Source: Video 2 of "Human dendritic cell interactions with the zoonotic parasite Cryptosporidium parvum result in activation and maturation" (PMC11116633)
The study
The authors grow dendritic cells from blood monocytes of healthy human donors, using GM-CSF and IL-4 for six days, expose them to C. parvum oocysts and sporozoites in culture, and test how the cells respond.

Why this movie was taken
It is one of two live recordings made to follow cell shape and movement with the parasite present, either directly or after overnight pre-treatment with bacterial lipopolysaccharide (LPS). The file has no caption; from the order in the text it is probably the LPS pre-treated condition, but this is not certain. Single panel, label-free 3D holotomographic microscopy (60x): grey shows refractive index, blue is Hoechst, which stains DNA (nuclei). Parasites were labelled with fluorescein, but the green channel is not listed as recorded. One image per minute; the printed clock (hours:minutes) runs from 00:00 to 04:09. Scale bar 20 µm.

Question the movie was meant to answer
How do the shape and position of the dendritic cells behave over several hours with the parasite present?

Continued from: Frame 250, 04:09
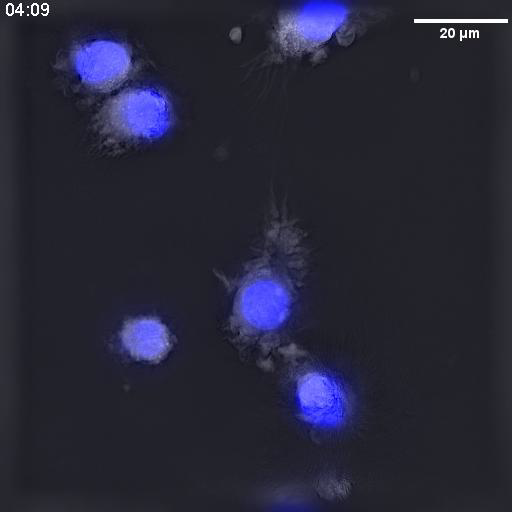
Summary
Dendritic cells move by building actin-rich veils and dendrites, adhering, and contracting to bring up the nucleus and rear; actin and myosin are inferred here, not imaged. These cells remained active for four hours, but mostly in short, reversible excursions. The initial three-cell cluster (00:00) rearranged by 00:12, and its uppermost cell crawled to the field edge by 00:26, then came back by 00:45. Another cell repeatedly reversed polarity, circled its neighbour (00:38–00:52) and overtook it by 01:41; close nuclei make these identities likely, not certain. The third cell, probably the one that had returned, slipped out of focus past the leader and reappeared at 02:10. Around 01:48 the leader's nucleus surged into cytoplasm already spread ahead. The neighbour detached near 02:00, crawled at 1–3 µm/min, then slowed while fine strands remained toward the old contact. The leader later left, returned and departed again (02:38–04:09). By contrast, the upper-left pair formed early and remained close, while the small lower-left cell ruffled and rounded with about 1 µm of net travel. Ring-like bodies drifted past without demonstrated capture.

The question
The movie answers partly. It clearly shows dendritic cells changing shape within minutes, with no lasting collective direction: compare 00:00, 00:52, 01:41, 02:38 and 04:09. Motility differs greatly between cells, and neighbours meet and part repeatedly. The cells remain structurally active to the end. It does not show whether parasite causes any of this. Without fluorescein, the 5 µm rings are only oocyst-sized; the 8 µm bodies are too large and carry weak Hoechst signal, more like cell remnants. Bodies touched near 00:38, 01:48 and 02:43 parted from the cells again, and the loop at 03:01 was probably membrane; I see no uptake and no sustained pursuit. The images change abruptly every 61 frames (01:00, 02:01, 03:02, 04:03), by up to several minutes' worth, so the recording probably paused there and sudden jumps at those times are not real speeds. Missed events in those gaps, between images or outside the focal plane remain possible. The LPS condition is uncertain, and no parasite-free or untreated comparison is shown.

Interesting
1. Cytoplasm often advances before the nucleus (01:41–01:51), but the nucleus sometimes leads (02:26). Cells may switch between front-led movement and rear contraction. In other work, LPS-matured human dendritic cells lose podosomes, and mature cells mainly use ROCK-dependent amoeboid migration [PMC5936769]. The displacement is clear; the mechanism is a guess. Test with live actin and myosin reporters, plus Arp2/3 or ROCK inhibition.

2. Strands between the leader and middle cell persist from 02:02 to 04:09. They carry no detectable Hoechst signal, which argues against the DNA traps that bovine monocytes release toward this parasite [PMC10376234], though very thin DNA could be missed. Retraction fibres are likeliest, but intercellular nanotubes are possible; continuity is unproven. Test with differently coloured membranes, dye transfer, and substrate-adhesion imaging.

3. The upper-left pair stays close from about 00:12 to 04:09 while other contacts break, and the small cell scarcely travels. This could reflect differences in adhesion, maturation or health. The contrast is clear in this field, but few cells are present. Test by tracking many cells, then staining for CD83, adhesion molecules and viability, with and without LPS and parasite.

